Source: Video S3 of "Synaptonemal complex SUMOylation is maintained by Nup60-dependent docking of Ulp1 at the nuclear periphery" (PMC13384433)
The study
The authors examine how the nuclear pore complex and the SUMO protease Ulp1, which is known to bind the pore in vegetative cells, act during meiosis in budding yeast (Saccharomyces cerevisiae, SK1 diploids).

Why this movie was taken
To follow Ulp1 in living cells undergoing meiosis, without artificial induction of a kinase. Cells were kept in sporulation medium in a microfluidic plate at 30°C. Single panel. Green is most likely Ulp1-GFP (the paper also filmed the core nucleoporin Pom34-GFP as a comparison, so this is not fully certain); magenta is Htb1-mCherry, a histone H2B that marks chromatin, so it shows the nuclei. Widefield deconvolution microscopy; whether this is a projection or a single slice is not stated for this file. Scale bar 2 µm. No clock is printed and the frame interval is not given for this movie (other movies in the paper used 15 min).

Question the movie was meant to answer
Where is the green signal relative to the chromatin over the course of meiosis, and does its distribution or intensity change?

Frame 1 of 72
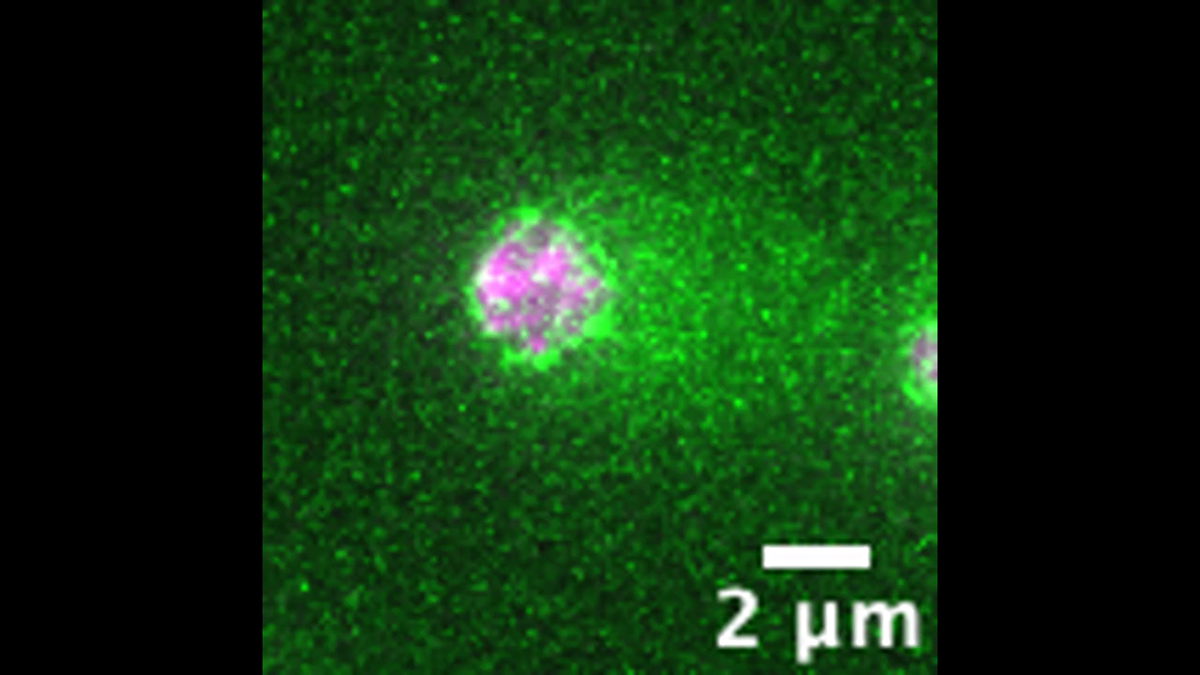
This diploid yeast cell holds one undivided nucleus and so has not yet completed its first meiotic division. Htb1 on the chromatin fills a single mass about 2.5 µm across, mottled rather than uniform, which would fit premeiotic or prophase chromatin, though histone alone cannot stage it.

Ulp1 (assuming that is the tagged protein) sits mainly at the nuclear edge, in an uneven rim with brighter patches that encloses the chromatin; the partly visible neighbouring nucleus has a similar rim. This matches its known binding to nuclear pore complexes, which in vegetative cells keeps the protease at the envelope, where it matures SUMO and removes it from selected proteins. The patches are probably clustered pores. Signal overlapping the chromatin could be pores above or below it, or some nucleoplasmic Ulp1. The diffuse haze to one side of the nucleus may be cytoplasmic protein, autofluorescence or out-of-focus light.

Yeast meiosis is closed: the envelope stays intact while one nucleus divides twice and four haploid nuclei are packaged into spores. Other work shows that pores are remodelled along the way, with the basket detaching temporarily and many core nucleoporins left outside the gametes. The movie asks whether Ulp1 stays at the rim throughout, or leaves the pores and changes in amount.

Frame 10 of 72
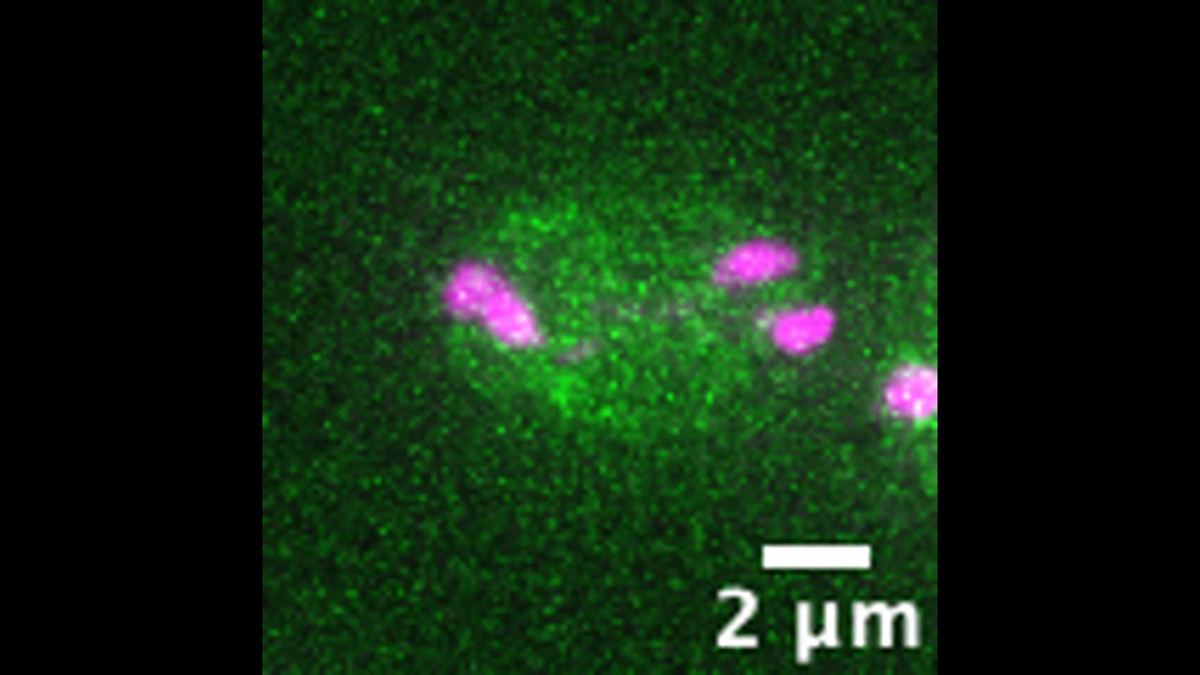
The cell has gone through anaphase I and is late in anaphase II, and Ulp1 has left the chromatin's edge in a single step. Within about one frame, anaphase I stretches the nucleus into two Htb1 masses joined by a thin bridge, as expected when the spindle pulls homologues apart inside an intact envelope. Ulp1 still outlines both, about twice as bright there as elsewhere in the cell, up to frame 8.

In anaphase II the chromatin is drawn into streaks, and at frame 9 Ulp1 gathers mid-cell between the separating ends. In other work core nucleoporins are left behind between the chromatin at this stage (PMC6711709), so Ulp1 may first be swept there with the pores. One frame later that concentration is gone and the signal is spread thinly through the cell, with almost no rim on the two compact masses at one end or the elongated, probably double, one at the other. The cell's summed signal barely changes across that step, which favours redistribution over sudden degradation. Core nucleoporins normally stay in the excluded mass for hours, so rapid dispersal fits Ulp1 coming off the pores. Faint Htb1 between the masses is probably trailing chromatin.

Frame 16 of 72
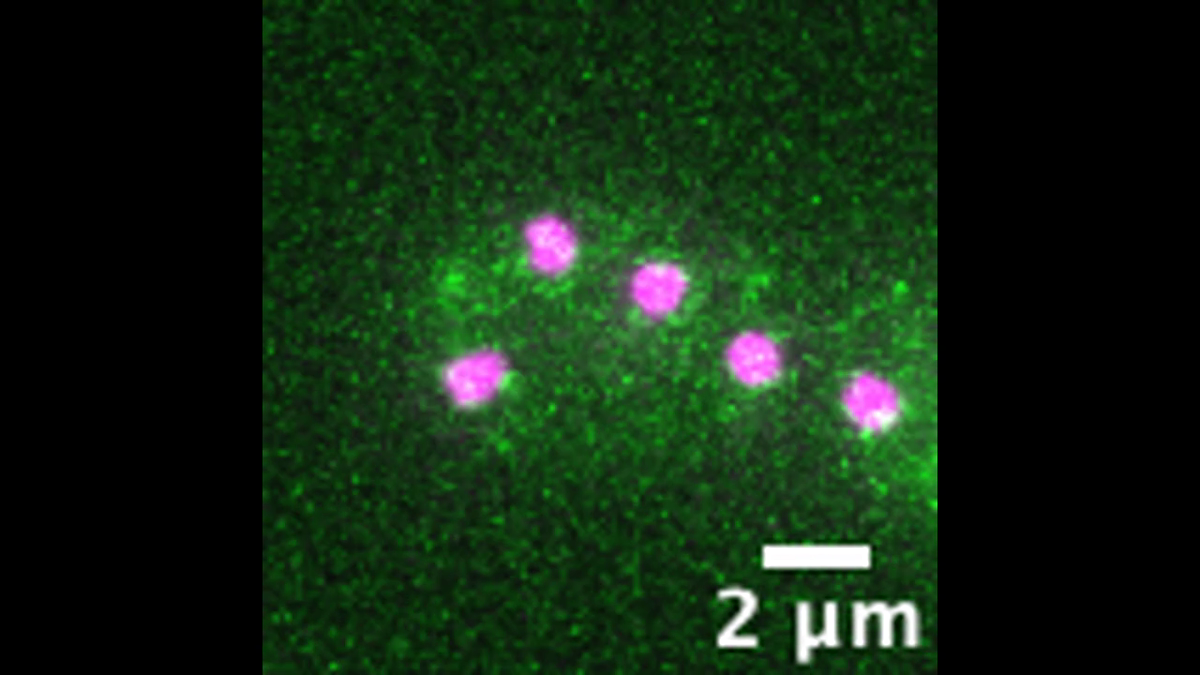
The cell finishes meiosis II and the chromatin rounds up into four gamete nuclei, and Ulp1 comes back to their edges. The elongated mass resolves into two, confirming the overlap suspected earlier, and the trailing Htb1 disappears as anaphase II ends. Because those trails ran between the cell's ends, nuclei paired at one end probably came from different spindles. The pairs hold for about two frames, then separate abruptly between frames 12 and 13, probably as the spindles disassemble and the nuclei move with their forming spores, although neither spindle nor prospore membrane is labelled. Each then stays a compact mass about 1.2 µm across.

Ulp1 shows no enrichment at the nuclei at frame 10 and only a slight one by frame 12; from frames 13 and 14 it clearly rises at their edges, to roughly 1.5 to 1.7 times the rest of the cell, against about 2 before anaphase II. It lies in partial arcs covering perhaps a third to a half of each edge, while patches persist elsewhere. Return just after anaphase II matches the behaviour of basket proteins in other work, which come back to the nascent nuclei within 30 min (PMC6711709); newly made protein would also fit.

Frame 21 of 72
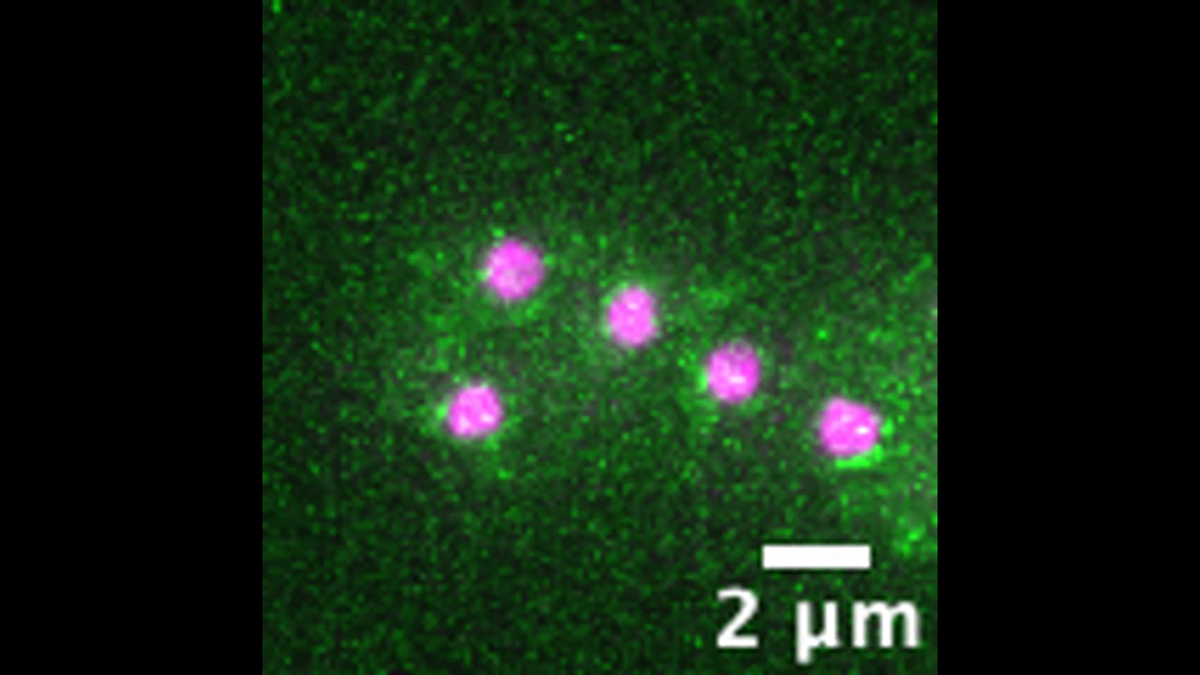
The four gamete nuclei have settled into early spore formation, with Ulp1 at their edges as partial arcs rather than a full rim. Five Htb1 masses are in view; the outermost, beside the neighbouring cell's haze, probably belongs to that cell. All stay compact, near 1.2 µm, and mostly shift together with only slight rearrangement, apart from the central and lower nuclei beginning to close at frame 21. This would fit nuclei now enclosed by prospore membranes, though no membrane is labelled.

Ulp1 patches and short arcs flank most nuclei in every frame, but their positions change from one frame to the next. Comparable patches are rare at places in the cell away from nuclei, so the association with gamete nuclei is real even though each patch is weak. The shifting could reflect turning nuclei or incomplete sampling of sparse pores. Diffuse, patchy signal also remains between the nuclei, so part of the detectable protein, or background fluorescence, lies away from chromatin. No steady rise follows the initial return, so recovery appears quick and then level in this interval.

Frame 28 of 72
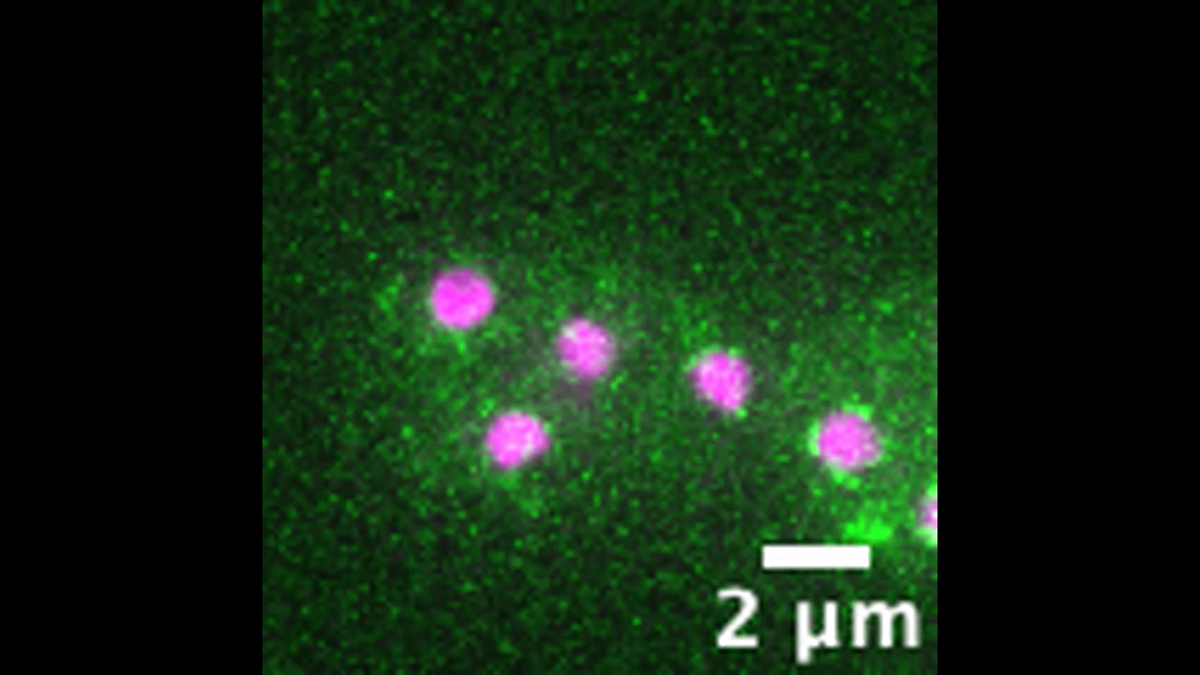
The young spores are still repacking inside the mother cell, and Ulp1 stays only partly arrayed around their nuclei. The four compact Htb1 masses keep their size, but the central and lower nuclei close in steps: to about 3.1 µm at frame 22, then, after little change, from 3.2 to 2.2 µm between frames 26 and 28, so the tetrad looks more diamond-shaped. Spores probably still shift or roll within the ascus, although no spore boundary is labelled.

Ulp1 appears as short arcs that change position, including a brief cap on the nucleus nearest the neighbouring cell in frame 27, while dispersed signal persists. This supports pore association without a lasting rise or a complete rim. The presumed neighbouring nucleus has clearer arcs by frames 27 and 28, close to a bright patch away from its chromatin, and another nucleus with Ulp1 at its edge comes into view. That cell may be at a different stage.

Faint Htb1 haze beside the central nucleus in frames 27 and 28 could be histone outside the gamete nuclei or out-of-focus light.

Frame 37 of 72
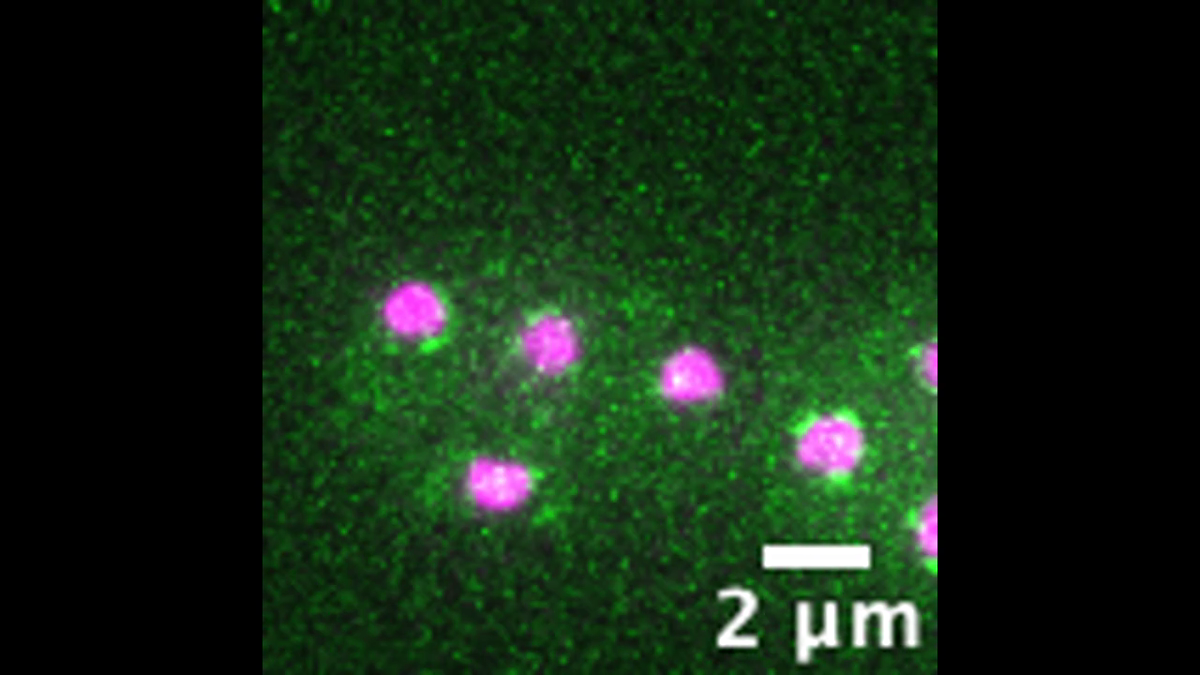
The tetrad remains a set of four separate gamete nuclei that keep rearranging, and Ulp1 still has not rebuilt a complete rim. The central and lower nuclei, which had closed to about 2.2 µm, separate again, with one jump between frames 29 and 30, to about 2.9 µm. The lower nucleus also draws away from the outermost one, from about 2.9 to 3.7 µm, so it is mainly this spore that moves. The earlier closing therefore reverses, which would fit spores still shifting in the mother cell rather than directed packing.

Ulp1 arcs look slightly firmer on the outermost nucleus, which from frame 33 repeatedly carries one on the side facing the cell interior, though arcs on the other nuclei come and go. A faint patch beside the lower nucleus persists away from chromatin, perhaps protein left outside the nuclei.

The neighbouring nucleus keeps clearer arcs after its nearby bright patch fades by frame 31, and they cover most of its edge by frame 37. At least three nuclei now lie there, so if they share one cell, it too has passed meiosis II. Faint Htb1 haze between the tetrad's central and lower nuclei lingers, perhaps histone outside the gametes.

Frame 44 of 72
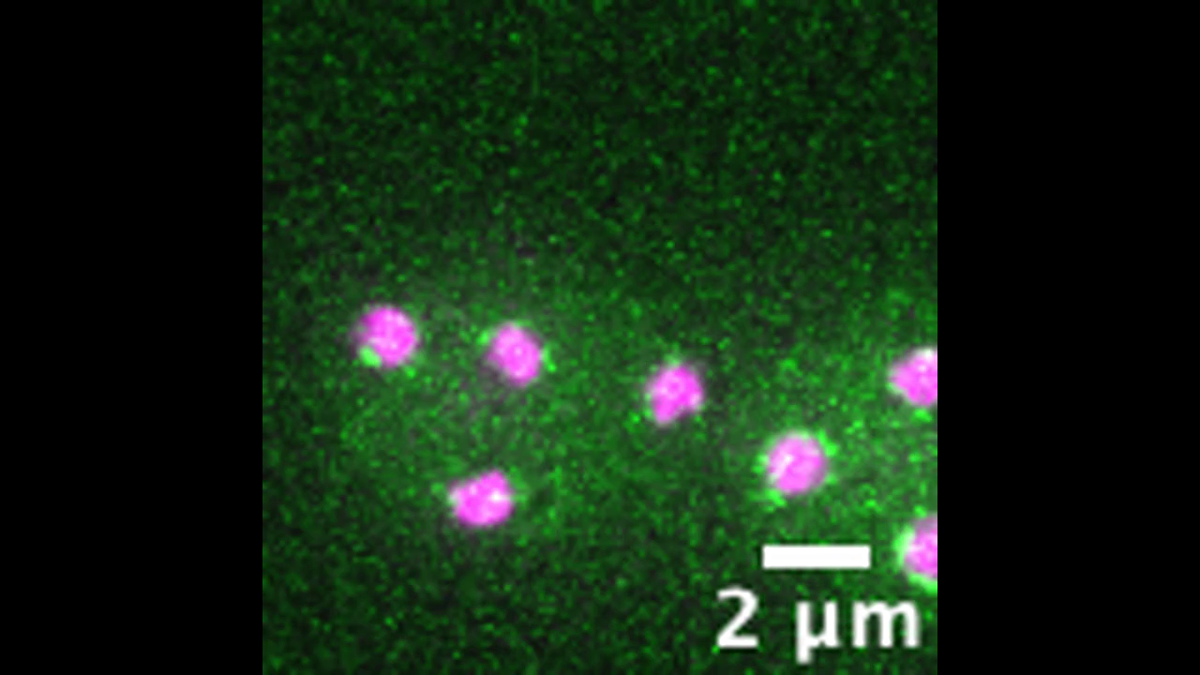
The tetrad stays in a stable post-meiotic state, with Ulp1 still present at the gamete nuclei only as patches. All four Htb1 masses stay compact, and the central and lower nuclei remain about 2.8 µm apart. Most of their displacement is shared with the neighbouring cell's nuclei, so it is drift of the field rather than spore movement.

On the outermost nucleus, Ulp1 forms discrete spots or short arcs that change side, with patches on opposite edges around frame 42 and one on the outer side by frame 44. This corrects my suggestion of a lasting bias toward the cell interior. Clustered pores on a turning nucleus, or partial sampling of a weak rim, could explain it.

The patch beside the lower nucleus lasts to frame 42, then is no longer distinct, perhaps dispersed, degraded or out of focus. Diffuse signal persists. The neighbouring nuclei keep stronger, broader arcs, so Ulp1 retention or recovery probably differs between cells, by stage or by focus.

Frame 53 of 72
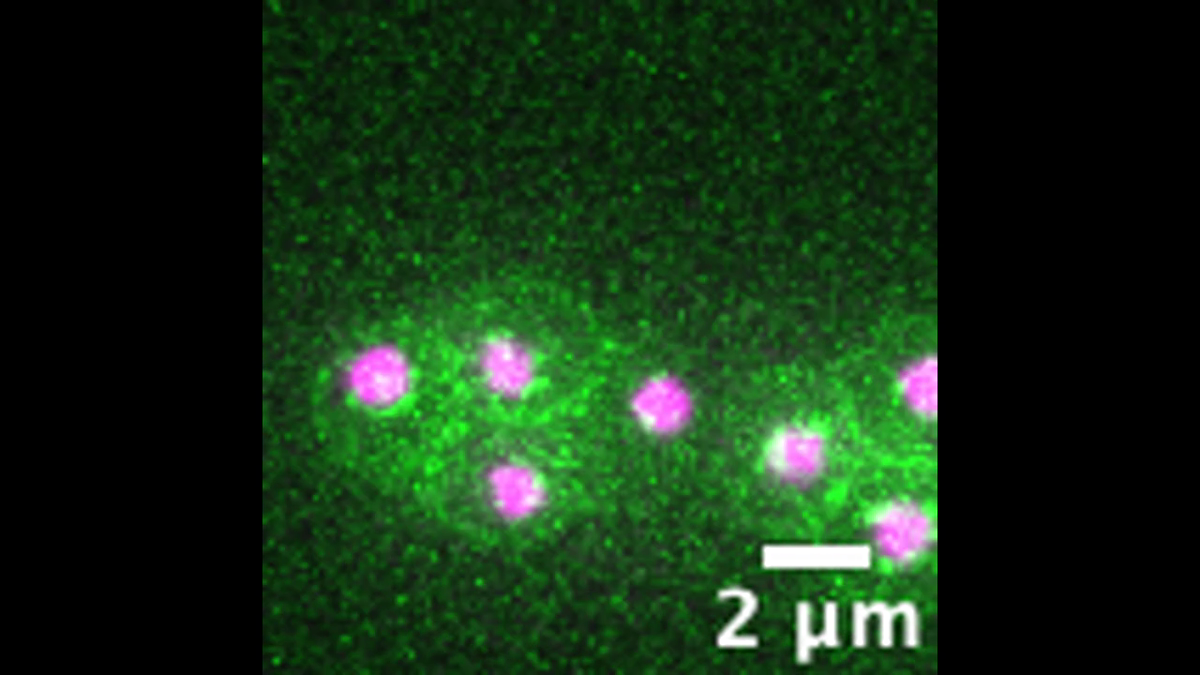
The mother cell abruptly enters a new state late in sporulation: between frames 52 and 53, diffuse signal in the Ulp1 channel more than doubles between the gamete nuclei and rises throughout much of its body. The neighbouring cell makes the same jump between frames 47 and 48, after one nucleus had a nearly complete Ulp1 rim at frame 47. Because the two cells brighten at different times, each within one frame, and the background stays dark, this is a cell-specific event rather than an illumination change.

The haze is strongest between the gamete nuclei, suggesting it lies mainly outside the spores. In other work, the mother vacuole lyses after gametes form and its proteases digest leftover material (PMC6711709). Lysis, spreading vacuolar fluorescence through the ascus, is plausible. In another of this study's movies, a tetrad with a differently localised green protein also brightens between its spores within one frame, so the rise need not be Ulp1; autofluorescence or freed tag would fit.

Until frame 52 Ulp1 spots still ring the nuclei incompletely, and at frame 53 no fuller rim forms, so the rise is not evidence of pore rebinding. The lower nucleus jumps toward the central one, from 3.2 to 2.4 µm, in the same step, as if the ascus interior collapses inward.

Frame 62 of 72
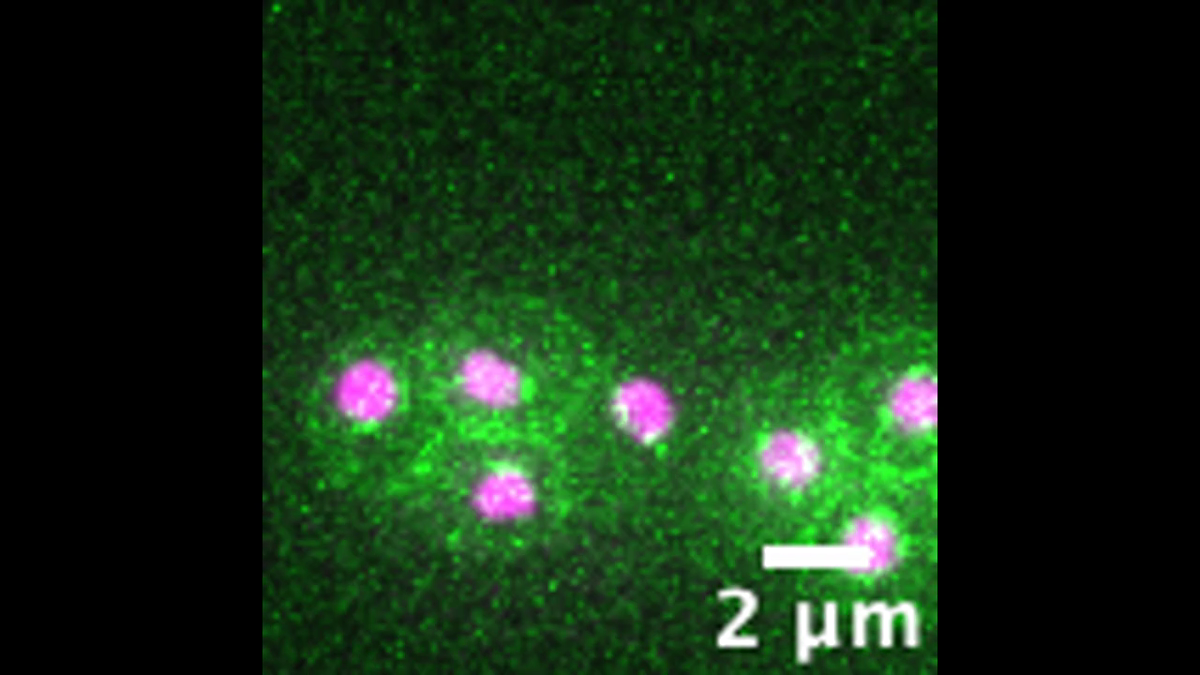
The ascus holds the state it entered at frame 53: the diffuse signal in the Ulp1 channel neither climbs steadily nor fades, in either this cell or its neighbour. A one-frame rise followed by a plateau fits a one-off release or mixing of contents, such as the vacuolar lysis guessed earlier, better than continued synthesis, but does not prove it. All four gamete nuclei keep compact Htb1 masses.

The brighter surroundings now reveal the spores themselves. Taken over several frames, rounded bodies roughly 2.5 to 3 µm across appear, most clearly around three of the nuclei, one nucleus in each; signal outlines them and is strongest in the seams where they abut. This supports nuclei sheltered inside spores while most of the added signal lies at spore surfaces or in the ascus remnant between them.

Ulp1 still touches the nuclei only as shifting spots and short caps, with no lasting rim. The neighbouring nucleus carries somewhat broader arcs, but the haze there has cut their contrast since its own brightening, so a difference between cells is harder to judge. The central and lower nuclei stay about 2.2 to 2.5 µm apart, with no clear further rearrangement.

